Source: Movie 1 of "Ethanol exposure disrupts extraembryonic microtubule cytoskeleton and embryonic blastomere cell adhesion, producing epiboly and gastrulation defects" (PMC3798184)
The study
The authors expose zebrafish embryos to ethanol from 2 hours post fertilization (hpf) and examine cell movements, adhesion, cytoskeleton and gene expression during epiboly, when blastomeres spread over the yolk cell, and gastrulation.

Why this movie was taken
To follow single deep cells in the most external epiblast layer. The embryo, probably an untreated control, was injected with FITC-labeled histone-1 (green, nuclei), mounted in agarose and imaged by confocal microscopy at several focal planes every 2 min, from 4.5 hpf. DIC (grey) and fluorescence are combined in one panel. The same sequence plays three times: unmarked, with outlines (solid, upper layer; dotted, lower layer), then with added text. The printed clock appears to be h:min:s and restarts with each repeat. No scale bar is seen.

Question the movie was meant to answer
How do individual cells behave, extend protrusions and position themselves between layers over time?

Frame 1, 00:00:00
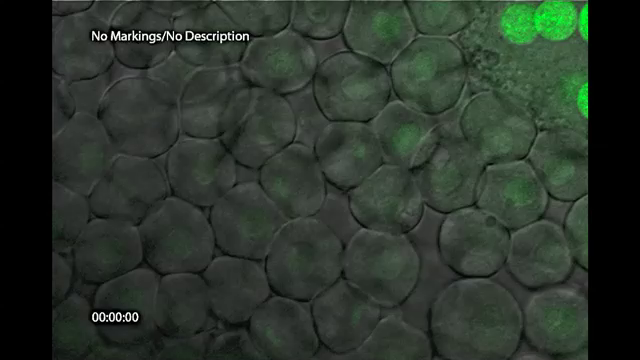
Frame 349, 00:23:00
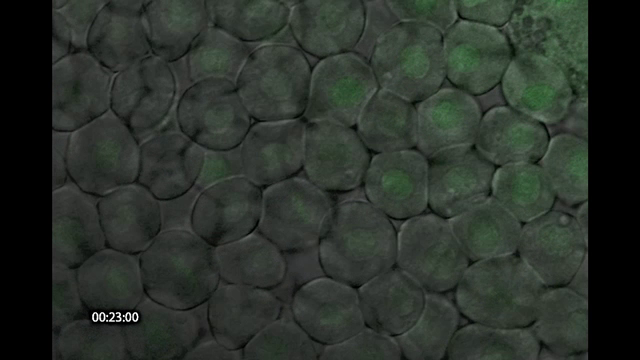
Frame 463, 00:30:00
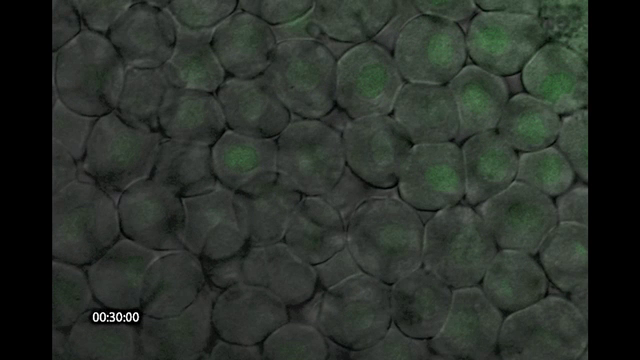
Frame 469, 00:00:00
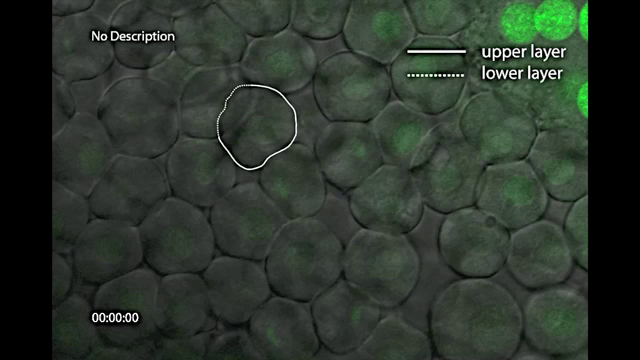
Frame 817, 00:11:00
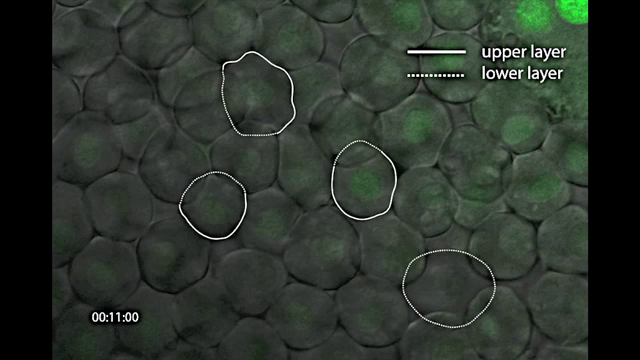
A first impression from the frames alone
A ring-edged body without clear histone signal appears to change position over or inside a cell, sits beside its nucleus and then fades. Frames: an irregular pale patch at 0-3 min is followed by a round body at about 5 min, a small ring at the cell's edge at 8 min, a dark-rimmed ring of almost nuclear size beside the nucleus at 13-16 min, a dark patch at 18 min and a faint mottled patch at 20-21 min. It is largely gone by 23 min, while the cell keeps its nucleus. Established knowledge: early zebrafish surface epithelial cells can engulf dying cells, and deep cells can bleb. Inference: this may be engulfed anucleate debris being processed, a large endocytic vacuole, or a bleb from a neighbour seen end-on. The apparent loss while the host stays intact could be clearance, which the experiment was not designed to score. Tracking one body across these positions is itself uncertain.

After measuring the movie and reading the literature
Ring-shaped body lingers beside a cell's nucleus
In a normal fish embryo, one round body that takes up little of the injected dye stays beside one cell's nucleus through 22 successive images and then drops from view, but the film cannot show whether it was inside that cell, or whether it was broken down or simply moved out of the viewing plane.

Two tests the interpretation needs cannot be run on this film: placing the body inside, above or beneath the cell, and telling destruction from a change of depth. Both need the original z-stack. What follows concerns one body beside one nucleus in one embryo.

The file is the untreated control. It holds 31 images; with the stated two-minute interval the printed clock understates time about twofold.

The body is real. A pale patch beside the nucleus becomes lobed, resolves into a dark-rimmed ring somewhat smaller than the nucleus at images 12-18, turns mottled, and cannot be recognised from image 23. The published figure shows the same ring at t=10 and not at t=20. It is poor in dye: greener cytoplasm lies on both sides in 22 of 22 images up to image 21, by at least two units, and in none of the next five by that margin, though a slight deficit lingers in four. The same search round 14 other tracked nuclei found no chain longer than 12 images, against 20 here. This argues against unrelated structures passing by.

Other measurements went against a firm reading. DIC texture did not separate the body from nearby cytoplasm, and its movement was not clearly tied to the host. Host identity is insecure at images 9-11, when a brighter nucleus emerges nearby.

The cause of the loss is open. Two neighbouring cells hold other inclusions, a granular body and a small vesicle, lost two to four images later, and the host nucleus brightens as the body goes. That suggests a depth change. But only 5 of 9 other nuclei brighten and fine DIC contrast is almost flat to image 23, so the whole field did not refocus; the change would have to be local. Breakdown inside the cell therefore remains a serious rival, as does debris in the overlying epithelium or a lobe of a neighbour. I put local depth change slightly ahead, at about 45%.

The source paper pictures the ring but neither marks nor discusses it; the text passages concern intercalation. The ethanol film is too crowded to score. The nearest opened paper, PMC13522565, shows surface epithelial cells taking up dying cells at this stage. A deep cell as host would be new, but that is exactly the part this film leaves untested. A dye-filled membrane label with the full z-stack would decide it.

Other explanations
1. Debris-filled phagosome or vacuole inside the deep cell, degraded there: about 22%. For: ring, then mottling, then loss with the nucleus intact; no field-wide refocus. Against: no uptake seen, no dying cell identified, no marker.

2. Body in, or just under, an overlying surface (EVL) cell: about 17%. For: EVL uptake of dying cells is documented at this stage; co-movement does not tie the body to the deep cell. Against: the dye deficit in the confocal plane, though shading from above could contribute.

3. Lobe or bleb of a dimmer neighbour pushed into the host, seen end-on: about 12%. For: outlines overlap at tp8-14; left-hand cells are dimmer. Against: about 44 min is long for a bleb; no neck seen.

4. Several unrelated structures passing through focus: about 4%. Against: unbroken dye deficit at a slowly turning bearing.

Host division at tp10-11: disfavoured, since the second nucleus is far brighter, but a lineage error is possible.

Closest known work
Nearest: PMC13522565 (opened by passages; Hakkinen et al., Nat Commun 2026). Same: zebrafish at 4.5-6.5 hpf, phagosomes holding dying progenitors or fragments; it says its group's earlier work covered spontaneous death. Differs: phagocytes are surface epithelial cells and targets are labelled. What would be left as new is a deep cell as host, and that is untested here.

PMC3744077 (opened by word search): deep-cell intercalation, same stage; only a reference-list entry matched.
PMC3252354 (deep-cell blebbing): not open, unread.
PMC12912265: abstract only; yolk-cell macropinocytosis.

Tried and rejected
DIC texture at the body: not discriminating. Relative drift and step correlation: did not place the body in the host. Field-wide refocus as cause of the loss: not supported, 5 of 9 nuclei brighter late. Body dye against intercellular gaps: not decisive, gaps 1-2 at tp5-8 but 5-10 later. Inclusion count in the ethanol film: not scorable. Literature searches for deep-cell phagocytosis, vacuoles, blebs and cell-in-cell: no direct match.

